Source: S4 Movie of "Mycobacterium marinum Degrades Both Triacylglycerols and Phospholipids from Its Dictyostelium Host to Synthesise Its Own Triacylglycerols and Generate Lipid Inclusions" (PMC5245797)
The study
Dictyostelium serves as a model host for mycobacterial infection. The authors study two host enzymes, Dgat1 and Dgat2, which catalyse the last step in making triacylglycerol, a neutral lipid that cells can store in lipid droplets. They use cells lacking one or both enzymes.

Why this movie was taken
It follows the fate of supplied fatty acids in live cells of each genotype. Fatty acids were added to the culture medium; no infection is described for this movie. Green is Bodipy 493/503, a dye for neutral lipids. Four panels, left to right: wild type (wt), dgat1 knockout, dgat2 knockout, dgat1&2 double knockout. Each image is a maximum projection of 6 sections 1.5 µm apart, taken every 10 min; a clock in minutes is at top left. Scale bar 10 µm. The file opens with a title card. White arrows, where present, were added by the authors.

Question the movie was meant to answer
After fatty acids are added, how does the distribution of neutral lipid staining change over time in each genotype, and do the genotypes differ?

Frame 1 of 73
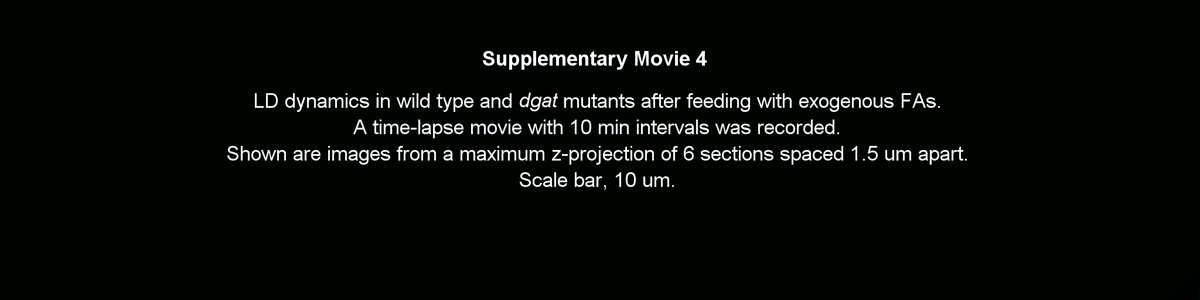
Dictyostelium amoebae take up fatty acids from their surroundings, and cells generally activate these to acyl-CoA before burning them, building them into membrane phospholipids or storing them. For storage, acyl chains are joined to glycerol in steps until a Dgat enzyme adds the third chain to diacylglycerol. In other eukaryotes the resulting triacylglycerol gathers between the leaflets of the ER membrane and buds into the cytosol as lipid droplets, each coated by a single phospholipid layer. This keeps energy in reserve and also protects the cell, because free fatty acids and diacylglycerol in excess disturb membranes and stress the ER.

The experiment overloads this pathway and removes its last step: one Dgat, the other, or both. If one enzyme does most of the work, its loss alone should reduce droplets; if they substitute for each other, only the double knockout should fail. Bodipy 493/503 partitions into neutral lipid, so compact puncta would suggest droplets, but it can also stain fatty-acid-rich membranes, so signal alone does not prove triacylglycerol.

No cells are visible yet. The title card confirms only that fatty acids are fed and droplets followed at 10 min intervals, so the starting lipid state of each genotype is still unknown.

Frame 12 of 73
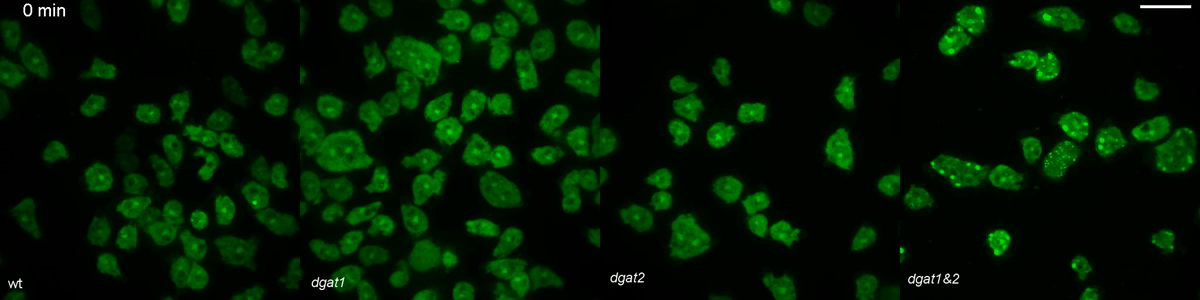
At the start of the recording, wild-type, dgat1 and dgat2 amoebae hold little concentrated neutral lipid. Bodipy spreads through their cytoplasm, with only a few small dots and, in many cells, one brighter patch near the centre. The diffuse part is probably dye dissolved in ER and other membranes; the patch may be the Golgi region, which in Dictyostelium lies beside the nucleus, but no organelle marker confirms this. So neither single knockout is obviously abnormal before a substantial store has built up.

The double knockout already differs: many of its cells contain numerous bright puncta. Without either Dgat these are unlikely to be ordinary triacylglycerol droplets. They could hold steryl esters, made by a different acyltransferase, or be membrane whorls or endosomes rich in unesterified lipid. Because the delay between feeding and 0 min is not given, the puncta could predate the fatty acids or be a rapid response to them. Only growth or persistence over time will help separate these.

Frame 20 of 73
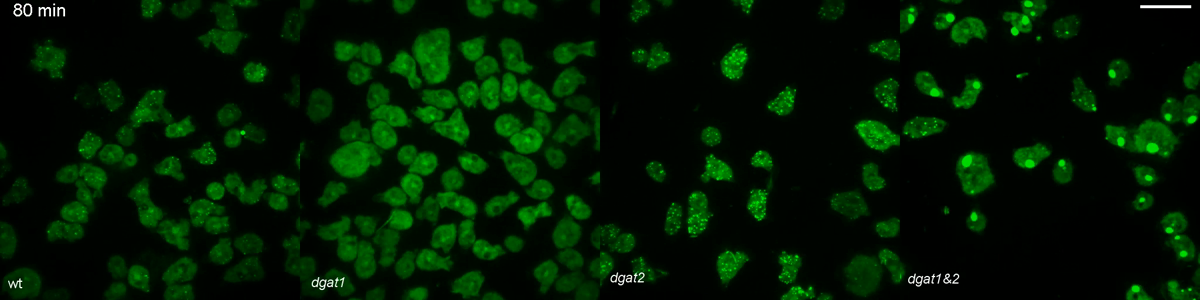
Dgat1 now appears to do most of the droplet building. Cells lacking Dgat2 but retaining Dgat1 fill with fine, scattered puncta, first seen in some cells at about 20 min and in most by 40 min. Wild-type cells follow more weakly, with puncta in many cells by 80 min but only about half as many per cell area. These are probably new neutral-lipid droplets budding from the ER. The *dgat1* cells stay diffuse, keeping only their central patches and few dots, so Dgat2 does not visibly replace Dgat1 on this timescale. That argues against simple redundancy, and matches bulk lipid work in which Dgat1 makes most of the triacylglycerol and also the neutral ether lipid (PMC7375469).

The double knockout takes another route: from about 10 to 20 min its scattered puncta begin to give way to one or a few bright bodies per cell, about 1.3 to 2 µm across and present in most cells by 60 min. Fusion or clustering of the puncta could produce them, but cells are too far apart in time to trace this. Blocked fatty acids may be collecting in ER-derived membrane, as reported for this mutant (PMC5612234), or a non-triacylglycerol neutral lipid may be pooling. Because *dgat1* cells lack these bodies, Dgat2 probably still handles some lipid without making visible droplets.

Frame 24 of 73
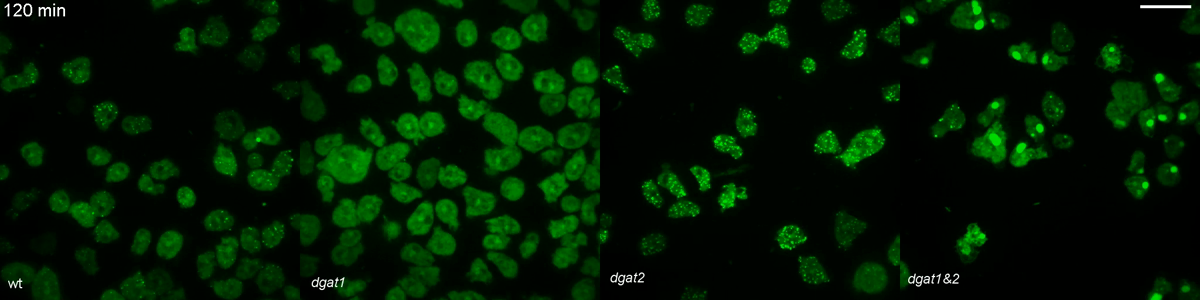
Cells lacking Dgat2 are still loading droplets between 80 and 120 min: their fine puncta become about a quarter more numerous per cell area and stand out more from the cytoplasm, without obvious coarsening, so these probable droplets stay small and separate as the cells crawl. Wild-type cells change little over the same 40 min and remain mixed, some with puncta and others nearly diffuse. Loss of Dgat2 thus does more than spare storage: it may leave more diacylglycerol for Dgat1, although differences in fatty acid uptake or dye loading could also contribute.

*dgat1* cells build no comparable store while their neighbours add to theirs, which makes a short delay in Dgat2 activity less likely. One very large *dgat1* cell shows several central-type patches at 100 min. This would fit one Golgi region per nucleus in a multinucleate cell, rather than a lipid depot.

In the double knockout the large bodies persist in most cells, so they are stable deposits, while a few cells still carry scattered puncta. A bright, lobed, grainy clump also appears at 100 min where a cell carrying one body lay ten minutes before, and then stays rigidly in place. It is probably a dying or dead cell, formed there or settled from the medium.

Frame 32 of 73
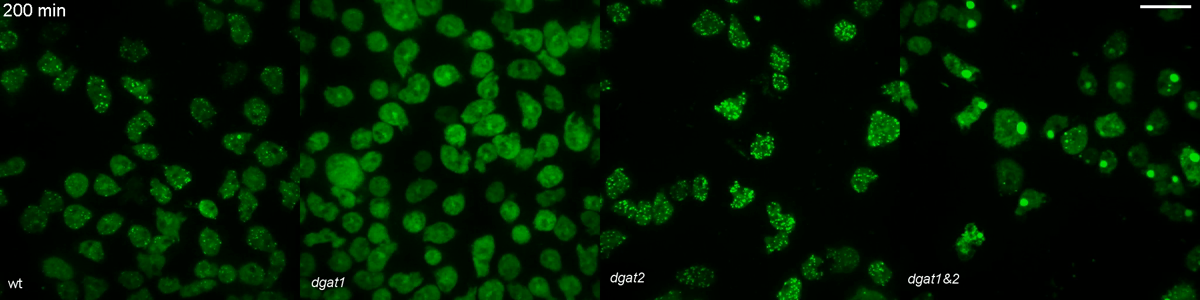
Wild-type cells are turning supplied fatty acids into stored lipid: between 120 and 200 min their puncta become roughly two-thirds more numerous per cell area, and most cells now carry distinct ones. Wild type is slower than *dgat2* but follows the same route. In *dgat2* cells the puncta grow brighter and somewhat more numerous while keeping the same fine apparent width, so Dgat1 is probably still adding neutral lipid to many small droplets rather than merging them. Growth of droplets smaller than the microscope can resolve would show as brightness, not width.

*dgat1* cells remain diffuse after more than three hours, with dark, unstained compartments, probably vacuoles or nuclei, and a central patch in many. They move and change shape normally, so their failure to store is not simply cell death. Dgat2 evidently cannot build a visible store here, even given time.

Double-knockout cells keep compact, round bodies as they move, so these behave as durable deposits. The lobed clump that appeared at 100 min keeps its exact outline for the whole interval and only dims slowly, while living cells around it move freely. It is therefore probably a dead cell, but a single example cannot show lipotoxicity.

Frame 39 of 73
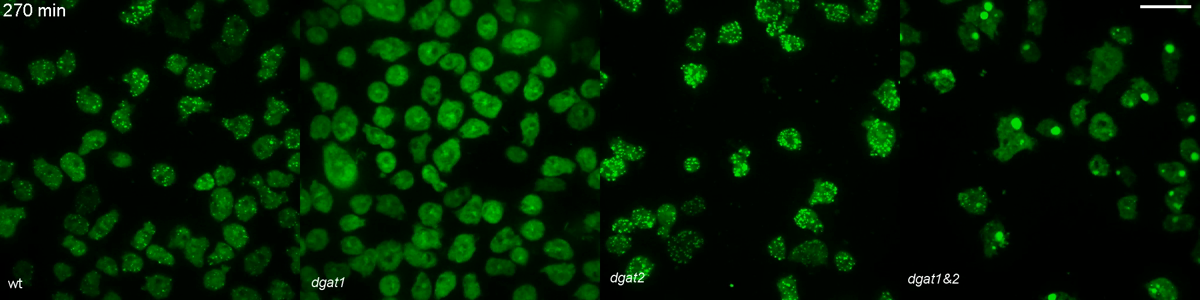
Wild-type cells are approaching a full complement of droplets: between 200 and 270 min the number of distinct puncta rises only modestly, but they keep brightening, and they remain less dense than in *dgat2* cells. The *dgat2* puncta stay fine and separate at a steady number, yet more of each cell reaches the brightest level the display can show. Their droplets may therefore still be filling, although further dye uptake could contribute.

*dgat1* cells still build no store. Their dye outlines dark compartments, often with one bright patch beside them. This supports staining of ER-like membranes and a Golgi region next to the nucleus, though without markers. Their brief dimming at 260 min affects the whole panel and reverses by 270 min, so it is probably an imaging fluctuation, not lipid consumption.

Double-knockout cells carry their round bodies through repeated shape changes, without dispersing them. They also dismantle the immobile clump. At 220 min a crawling cell with its own round body lies over it, by 230 min the clump has left its place, and two neighbouring cells then carry rough, bright lumps and extra small dots through 270 min. This looks like phagocytosis of a dead cell's remains, so some puncta in these two cells are probably eaten material rather than droplets they made.

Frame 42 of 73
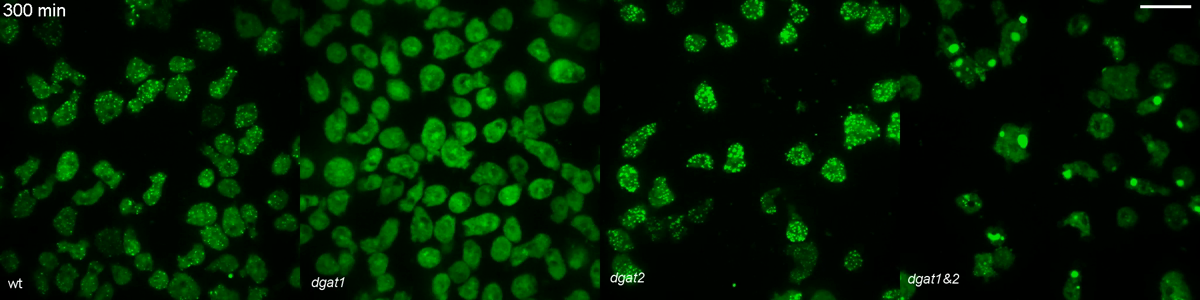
Lipid handling is close to steady from 270 to 300 min, so each genotype is largely maintaining its established stores. Wild-type and *dgat2* cells keep many separate puncta while crawling and changing shape, with no clear gain, loss or fusion. Droplet synthesis and breakdown may be roughly balanced, or the fatty acid supply may be falling; the movie cannot tell these apart.

*dgat1* cells still show mesh-like staining around dark compartments, often with a bright central patch and only occasional dots. Dye in ER-like membranes remains the likeliest reading. The panel softens at 290 min and recovers by 300 min, so it gives no evidence of lipid turnover.

In the double knockout, one large cell rounds up at 280 min and extends projections again by 290 min, keeping its main body. It is a living cell carrying a durable deposit, quite unlike the motionless clump its neighbours removed earlier. A large spread neighbour stays largely diffuse throughout, so these bodies form unevenly between cells, unless its deposit lies outside the imaged depth.

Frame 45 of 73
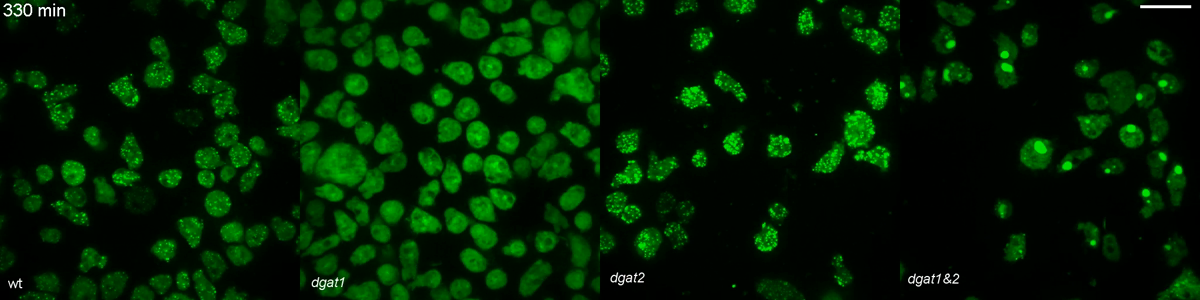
Lipid storage stays at its plateau from 300 to 330 min: wild-type and *dgat2* cells keep separate puncta, denser in *dgat2*, with no clear gain or loss. Droplets that stay this small among crawling, deforming cells are probably well coated and resist fusion.

*dgat1* cells remain diffuse, with only rare dots. Two or three very large cells or overlapping cells are prominent by 330 min, and these too lack a store, so even a large volume of cytoplasm accumulates no visible droplets without Dgat1.

In the double knockout, the large cell stretches out at 310 min and is round again by 320 min. It had a large and a smaller body at 300 min, but afterwards one dominant body, elongated at 330 min. The two may have merged or packed together, although overlap in the projection could look the same. Either way, the deposit persists, and the diffuse spread neighbour still shows no comparable one.

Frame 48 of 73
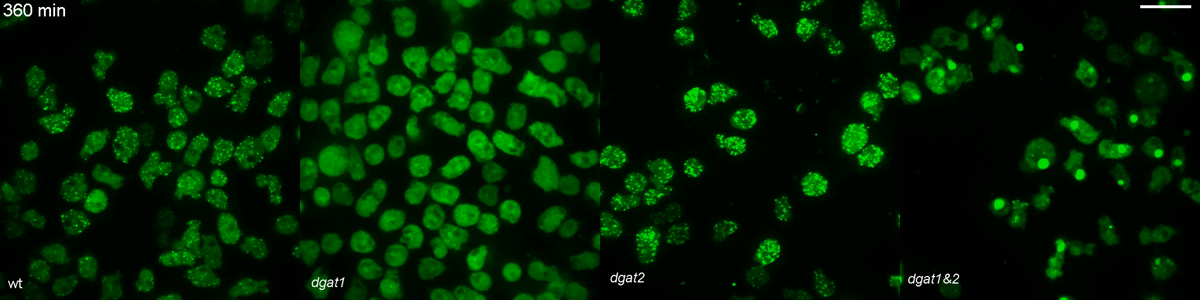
The three genotypes with at least one Dgat hold their lipid state from 330 to 360 min. Wild-type and *dgat2* cells keep separate puncta, still denser in *dgat2*, with no trend in size or number. *dgat1* cells crawl and reshape actively but show only mesh-like membrane staining, dark compartments and occasional dots, so their motility clearly does not depend on a visible lipid store.

In the double knockout, the large cell spreads at 340 min, rounds up by 350 min and still carries one dominant body, now compact and near its edge. At 340 min a second bright body lies right beside it, but at the edge of a smaller cell pressed against the large one, so this is contact between two cells and not one deposit dividing or two merging. Several other bodies also sit at cell margins, and a few have little cytoplasm around them by 350 to 360 min. They may simply be displaced within thin or dim cells; expulsion is possible, but no release can be followed at this interval. The spread neighbour rounds up and remains diffuse apart from one or two faint spots.

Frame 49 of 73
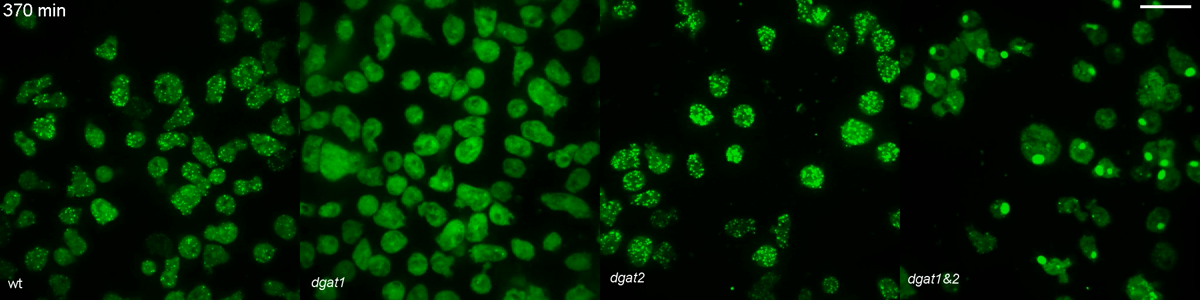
Lipid storage does not visibly change from 360 to 370 min, although the cells crawl and reshape enough to rearrange the field. *dgat1* amoebae move and deform with only diffuse dye: in several, it forms a mesh or short streaks around dark compartments, as expected for ER-like membrane sheets, and bright central patches remain in some. The very large *dgat1* cell or cell group is equally free of a store. Wild-type and *dgat2* cells keep their separate puncta.

In the double knockout, the large round cell still holds its dominant body against one edge, as it has since 350 min, without release. The dim neighbour changes abruptly. At 360 min it is a smooth, round, diffuse cell; at 370 min a brighter, grainy, lobed mass with hollow compartments occupies about the same place. It closely resembles the motionless clump of 100 to 210 min, so this cell has probably collapsed and died, although other cells climbing onto it could look similar. It held only faint spots beforehand. Whether failing to form a deposit endangers a cell cannot be judged from one case.

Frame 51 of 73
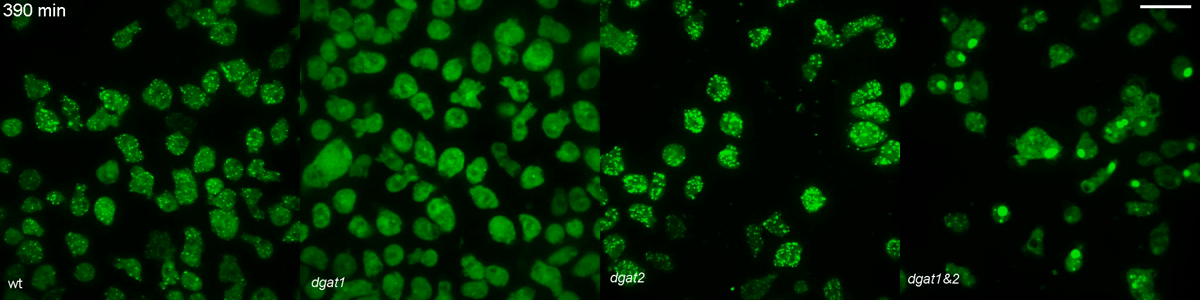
Stored lipid is again maintained rather than visibly built or consumed from 370 to 390 min. Wild-type and *dgat2* cells keep separate puncta through marked shape changes. *dgat1* cells extend projections and crawl with mesh-like membrane staining and only isolated small dots, which are too few to suggest that Dgat2 has begun building a delayed store.

In the double knockout, the large round cell elongates by 380 min, when its main body looks smaller and lies further inside, then spreads by 390 min with a bright body at its margin. The deposit is therefore probably moved about by cytoplasmic flow and cell deformation rather than being on its way out. Its apparent shrinkage may reflect rotation or depth, since a bright body is back ten minutes later.

The grainy mass that replaced the dim neighbour keeps its lobed, hollow outline and hardly moves, as a dead cell would. Cells carrying compact bodies now lie on and against it, so the bodies seen within its outline probably belong to them and are no late deposit of its own. They may be starting to engulf it.

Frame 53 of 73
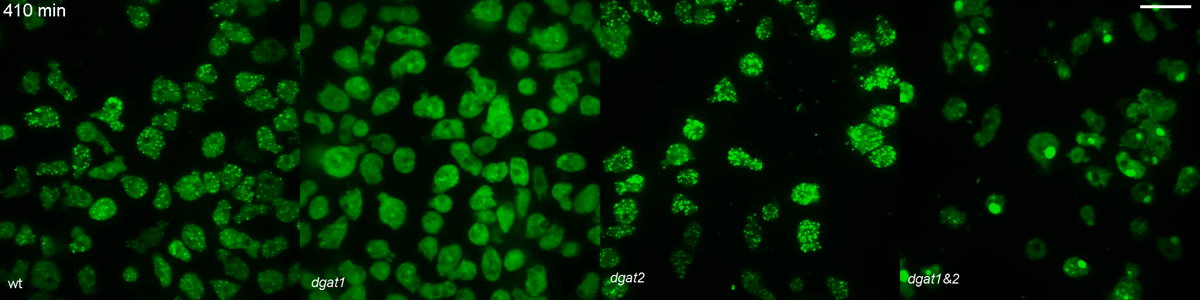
Each genotype maintains its lipid state from 390 to 410 min while the cells keep crawling and changing shape. Wild-type and *dgat2* amoebae keep separate puncta, still denser in *dgat2*, with no net growth or loss. *dgat1* cells show only mesh-like staining around dark compartments plus the odd bright dot or central patch. Their very large cell, elongated at 390 min, is round by 400 min and still has no visible store.

In the double knockout, the large cell stays spread at 400 min, with its bright body inside the margin and a grainy cytoplasm, then rounds up by 410 min around one compact, off-centre body. The deposit has again survived a spreading and rounding cycle without dispersing or being expelled, as a cohesive lipid mass would. The graininess at 390 to 400 min could be small lipid bodies or folded membrane seen in a flattened cell.

Nearby, cells with compact bodies spread over the lobed, grainy mass. By 400 min fine granules line their edges, and by 410 min the mass has lost its earlier outline. This again fits neighbours pulling apart and eating a dead cell, which can load them with lipid they did not make.

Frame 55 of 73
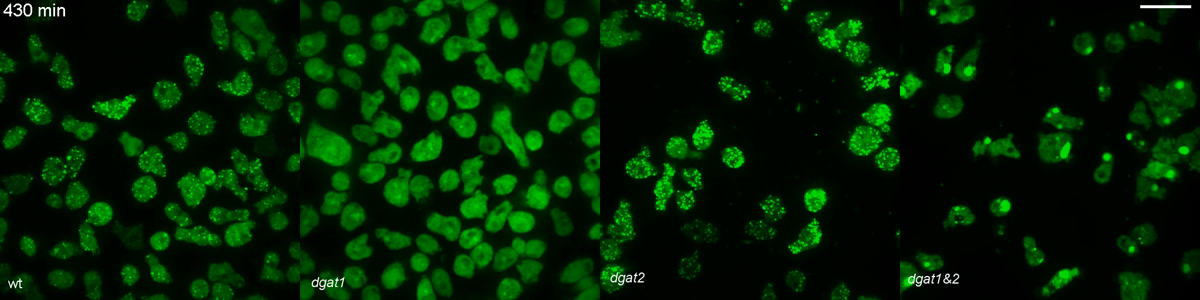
Lipid stores do not visibly grow or shrink from 410 to 430 min: wild-type and *dgat2* cells keep separate puncta, and *dgat1* cells stay diffuse while crawling. Some *dgat1* cells form deep, open notches at their edges, including a crescent-shaped cell at 430 min. These may be macropinocytic cups, which Dictyostelium uses to drink medium, or simply gaps between projections. If they are cups, fluid uptake continues without a visible store.

In the double knockout, the large cell spreads again and its deposit changes with it, from compact and rounded at 410 min through oval at 420 min to a long, narrow body near the margin at 430 min. A free oil droplet should be pulled round by surface tension, so the elongation fits a softer, membrane-rich mass or several packed bodies, though squeezing or a tilted view is possible.

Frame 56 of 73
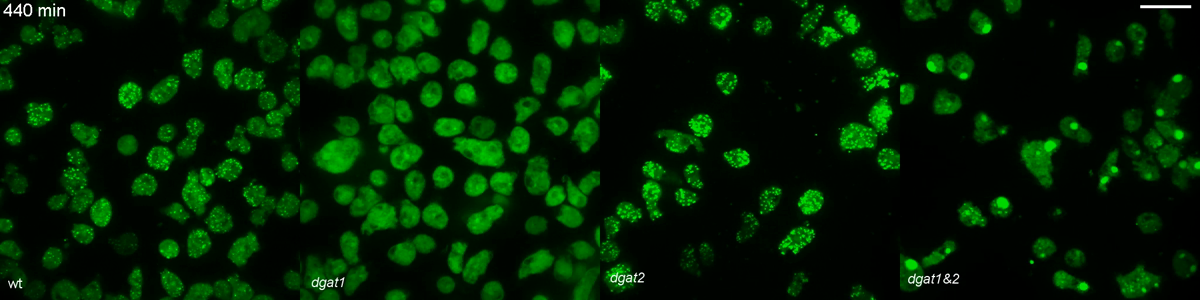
Lipid stores hold steady from 430 to 440 min: wild-type and *dgat2* cells keep separate puncta, with no clear gain, loss or fusion.

*dgat1* cells still store nothing visible beyond the odd dot. One large cell, ragged at one end and smooth at the other as in a crawling amoeba, contains several dark, rounded compartments outlined by dye. These may be several nuclei, fluid-filled macropinosomes or contractile vacuoles. Few deep edge notches are evident now. In other work on Dictyostelium, macropinocytic cups close within a few minutes, so 10 min sampling cannot show whether the earlier notches became internal vacuoles.

In the double knockout, the large cell is spread into a broad, angular shape, and its narrow deposit of 430 min is replaced by a shorter, more compact bright body at the margin. This return fits reversible deformation of a soft mass, although an elongated body seen end-on would look similar. The deposit is again retained, so reshaping does not require lipid to be made or consumed.

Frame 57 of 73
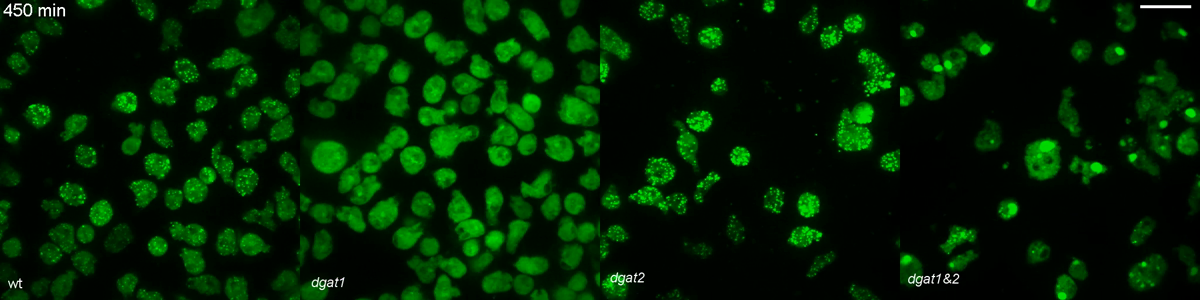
Lipid storage does not visibly change from 440 to 450 min: wild-type and *dgat2* cells keep separate puncta, while *dgat1* cells crawl and reshape with only diffuse dye and rare small dots.

The large *dgat1* cell with several dark compartments now probably has a broad, ragged body and a narrow extension, although its identity across 10 min is not certain. One dye-outlined compartment lies in the extension, and the others are no longer distinct. Emptying contractile vacuoles or processed macropinosomes could explain this, but nuclei covered by stained cytoplasm in the projection would disappear from view too. The very large *dgat1* cell nearby has rounded up, still without a store.

In the double knockout, the large cell rounds again and two dark spaces, probably vacuoles or nuclei, become clear in its cytoplasm. Its deposit is broad and lies close against one side of the cell, much where it was before the cell rounded. This fits a soft, retained deposit spreading under the cell edge as the cell deforms, though its boundary is less sharp than before.

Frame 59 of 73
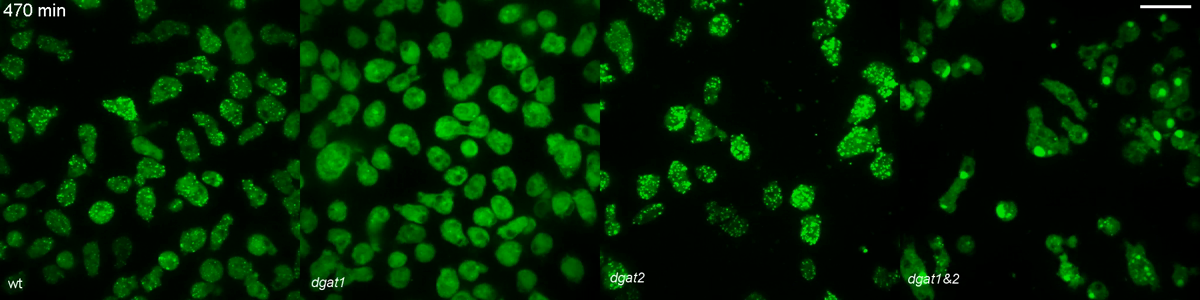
Lipid stores hold steady from 450 to 470 min: wild-type and *dgat2* cells keep separate puncta as they crawl, and *dgat1* cells stay diffuse.

One *dgat1* cell appears as two rounded lobes joined by a narrow bridge at 470 min. This may be late cytokinesis, which would mean these cells can still divide without a visible store. Two neighbours touching or a cell stretched while crawling could look the same, and no rounded mother cell can be confidently traced.

In the double knockout, the large cell elongates by 460 min, with its compact body at one end and several dark, probably vacuolar compartments along its length. By 470 min it is shorter and wedge-shaped, with the body still at its broad end and a much smaller one beside it. The deposit therefore stays peripheral and in one piece while the cell remodels around it, as repositioning by cell deformation would predict. A small bright dot with no visible cytoplasm appears elsewhere at 470 min; it could be released lipid, debris or part of a dim cell.

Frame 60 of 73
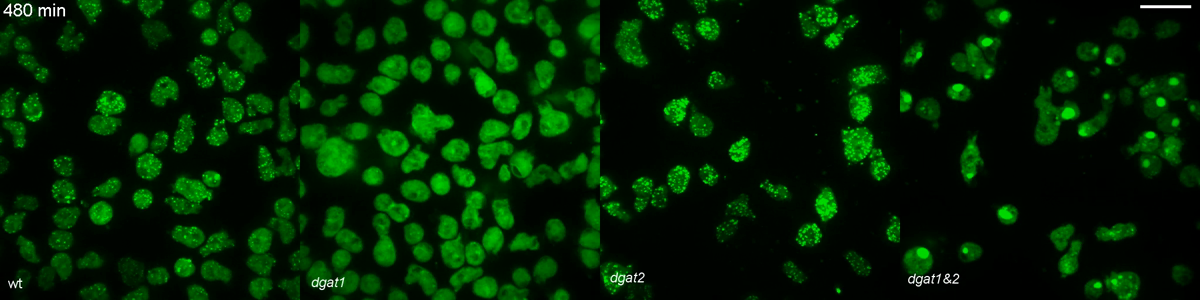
Lipid stores remain steady from 470 to 480 min: wild-type and *dgat2* cells keep separate puncta, and *dgat1* cells crawl with diffuse dye and isolated dots. The bridged *dgat1* pair is gone, with separate, irregular cells in its area. Completed division would fit, but so would neighbours crawling apart, because neither lobe can be followed with confidence.

One *dgat1* cell now has a thin, dye-outlined wall curving around a dark space at its edge. This resembles a closing macropinocytic cup or new macropinosome more than a gap between projections, so it modestly supports continued fluid uptake; a contractile vacuole remains possible.

In the double knockout, the wedge-shaped cell is probably now an elongated cell whose main length is diffuse, while a large bright body fills a rounded lobe at its flank, with a few small bodies at the junction. The lobe may be part of the same cell, in which case the deposit has been pushed into a side projection, or it may be a smaller cell pressed against it. Rapid consumption is unlikely, since bodies persist in many other cells. The isolated bright dot has disappeared, so it gives no firm evidence of lipid release.

